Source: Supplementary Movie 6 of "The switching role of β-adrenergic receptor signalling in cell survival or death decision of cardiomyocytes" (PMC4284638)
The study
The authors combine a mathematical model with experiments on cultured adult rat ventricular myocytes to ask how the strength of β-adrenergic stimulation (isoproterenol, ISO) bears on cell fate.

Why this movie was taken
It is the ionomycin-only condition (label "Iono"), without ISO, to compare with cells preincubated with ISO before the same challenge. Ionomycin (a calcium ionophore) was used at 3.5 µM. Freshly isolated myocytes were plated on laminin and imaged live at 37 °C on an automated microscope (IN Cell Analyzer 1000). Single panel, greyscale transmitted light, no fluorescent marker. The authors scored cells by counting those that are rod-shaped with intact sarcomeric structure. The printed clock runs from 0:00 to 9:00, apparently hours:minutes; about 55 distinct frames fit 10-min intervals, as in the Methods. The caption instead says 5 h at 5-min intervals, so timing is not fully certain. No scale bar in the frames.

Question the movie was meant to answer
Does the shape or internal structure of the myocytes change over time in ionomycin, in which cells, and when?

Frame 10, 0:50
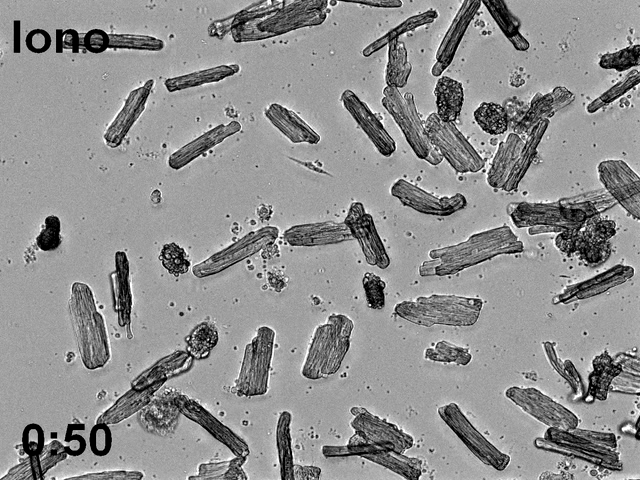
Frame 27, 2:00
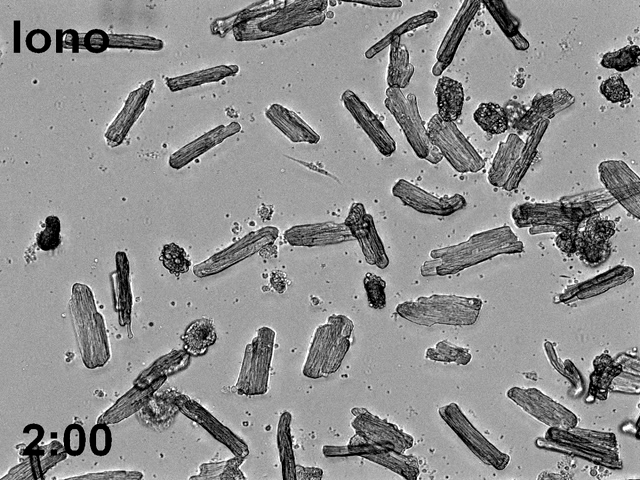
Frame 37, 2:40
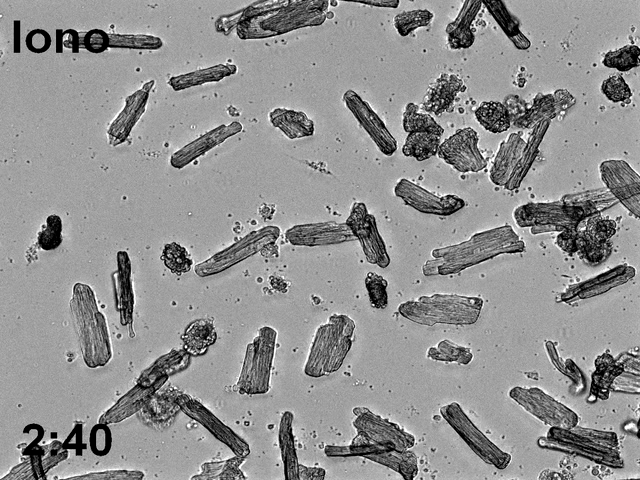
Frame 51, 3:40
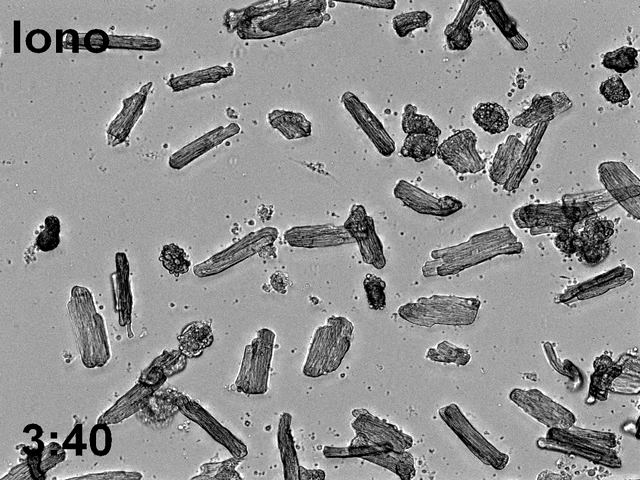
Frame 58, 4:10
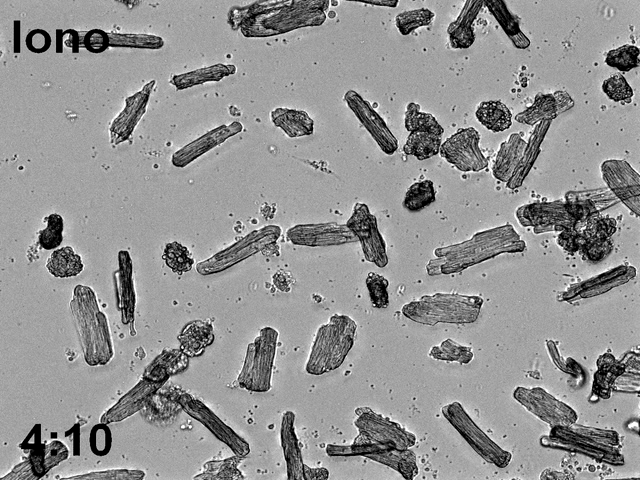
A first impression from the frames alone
Connected and unconnected cells fail in the same 10-min interval. Frames: between 2:20 and 2:30 the touching group turns into dark lobes and a fan, a rod at the upper edge gains a knob, and a small rod touching no neighbour shortens by about a fifth. An already collapsed granular cell on the group becomes paler and looser. Established: hypercontracture can pass between coupled cardiomyocytes through gap junctions. Inference: gap junctions cannot reach the free rod, and a dead cell is unlikely to respond physiologically, so a diffusible signal, a brief fluid or mechanical disturbance, or several mechanisms at once deserve consideration. A mechanical tug could explain the change in the dead cell.

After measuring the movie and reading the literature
Separated heart cells shorten beside collapsing cluster
In one 10-minute interval of one ionomycin movie, a touching cluster of heart cells collapsed and 3 of 22 clearly scorable other cells, with no visible contact to it, shortened abruptly in the same part of the field; a shared local cause is likely but untested.

The decisive tests could not be run: no calcium or membrane dye, no gap-junction block, and one image per 10 min. What follows concerns co-timing in one event, not mechanism.

Ionomycin loads myocytes with calcium, and an overloaded myocyte can collapse abruptly. Between clock 2:20 and 2:30 a touching group in the upper field collapses, an upper-edge rod gains a knob and a granular cell turns pale and loose. It is the movie's largest persistent change, 9,325 against 1,947 px. A separate small rod shortens by 20%, from both ends.

Two further rods without visible contact step in the same interval. Rod A shortens at both ends, 3.6 and 1.2 px against a usual 0.2 px, and a top-edge rod retracts 4.0 px, then creeps. Of 22 objects that could be called clearly, 3 respond: 3 of 7 in the upper field and 0 of 15 below. Three more are weak and not confirmed at their edges. The knob-ended rod is not clearly isolated.

Chance is not dismissed. Three isolated events sharing any one interval is unremarkable (p=0.23). Three in the interval set by the clump is unlikely (p=0.005), and responders lie nearer the group (p=0.013), but both tests were made after seeing the data. Counting the clump gives p=0.028, about 0.14 across five movies.

An imaging fault is unlikely. Debris stays put, and the same measure detects imposed shifts, so a sweeping flow is unlikely, though a brief bump is possible. Both-end shortening argues against a tug.

The interpretation is partly supported. Gap junctions cannot readily explain the three separated rods, so a local shared cause is the best reading. A released substance is possible, but responses do not follow distance: the dark rod, the adjacent pair, rod B and three rods at 142-163 px are silent or nearly so.

No clear repeat was found in 4 other movies; Movie 8 is ambiguous because cells vanish at its burst.

The source paper prints this field: Fig. 4h enlarges the very fan cell, at 0:00 and 5:00. The shared interval is not described in the passages read, and supplement text does not mention ionomycin. Contracture spreading through gap junctions is known. What remains new is one event with 3 separated rods, found against a short literature search.

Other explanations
1. Local mechanical or fluid disturbance, e.g. a floating cell (about 30%). For: floaters cross this movie; the granular cell shifts. Against: debris persistence is 0.68 inside (n=19) and 0.68 outside (n=143), and imposed 4-8.5 px shifts cut it to 0.00-0.11. A brief shock that leaves stuck debris in place is not excluded.
2. Coincidence of independent failures (about 25%). For: p=0.23 unconditioned; isolated cells fail abruptly at other times, e.g. bent rod at 22 to 23. Against: p=0.005 in the clump's interval and nearness p=0.013, both post hoc.
3. Tug through unseen strands (about 7%). Against: in the small rod and rod A both ends move inwards, and the group-facing end of rod A moves away from the group.
4. Gap junctions: plausible within the touching chain (untested); under 3% for the three separated rods unless contact is invisible.
5. Imaging artefact (under 3%): persistent change, ordinary jitter, unchanged neighbours in the same image.

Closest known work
Nearest opened: PMC12325465 (passages), a review citing Ruiz-Meana 1999 and Garcia-Dorado 1997: hypercontracture passes between coupled cardiomyocytes through gap junctions and sodium, and hypercontracted cells may damage adjacent ones mechanically. Same: neighbours contract together. Left as new: 3 rods with no visible contact stepping in the group's interval, in one event. The primary papers were not opened.
PMC11639682 (passages): ferroptotic trigger waves, 5.5 um/min; simple bystander spread said to reach about 20 um or 2-3 cells. That speed gives about 55 um in 10 min, too slow here if 1 px is roughly 1 um (assumed). Different cells and trigger. Its 20 um limit counts against the diffusible reading.
PMC11947162 (passages): ferroptosis spread needing close membrane contact; differs.
PMC5292780 and PMC5680572 (search abstracts only): bystander signals in connected retinal epithelium, ROS part not blocked by gap-junction blockers.
PMC13705572 (search abstract only): phospholipase causes hypercontracture in isolated rat cardiomyocytes; neighbours not addressed in the text seen.

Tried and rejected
Splice, stage jump, focus. Whole-field disturbance: 0 of 15 lower objects respond. Sweeping flow: debris stays, with imposed-shift controls. Tug: both ends move inwards. Distance law: silent near cells. Replication in Movie 8: cells disappear then, and p=0.34. My earlier statement that only the group-facing end of rod A moved: withdrawn after re-measurement. My earlier statement that p=0.028 did not allow for interval choice: wrong; it does, but not for five movies. Weak responders and spindle not counted as evidence.

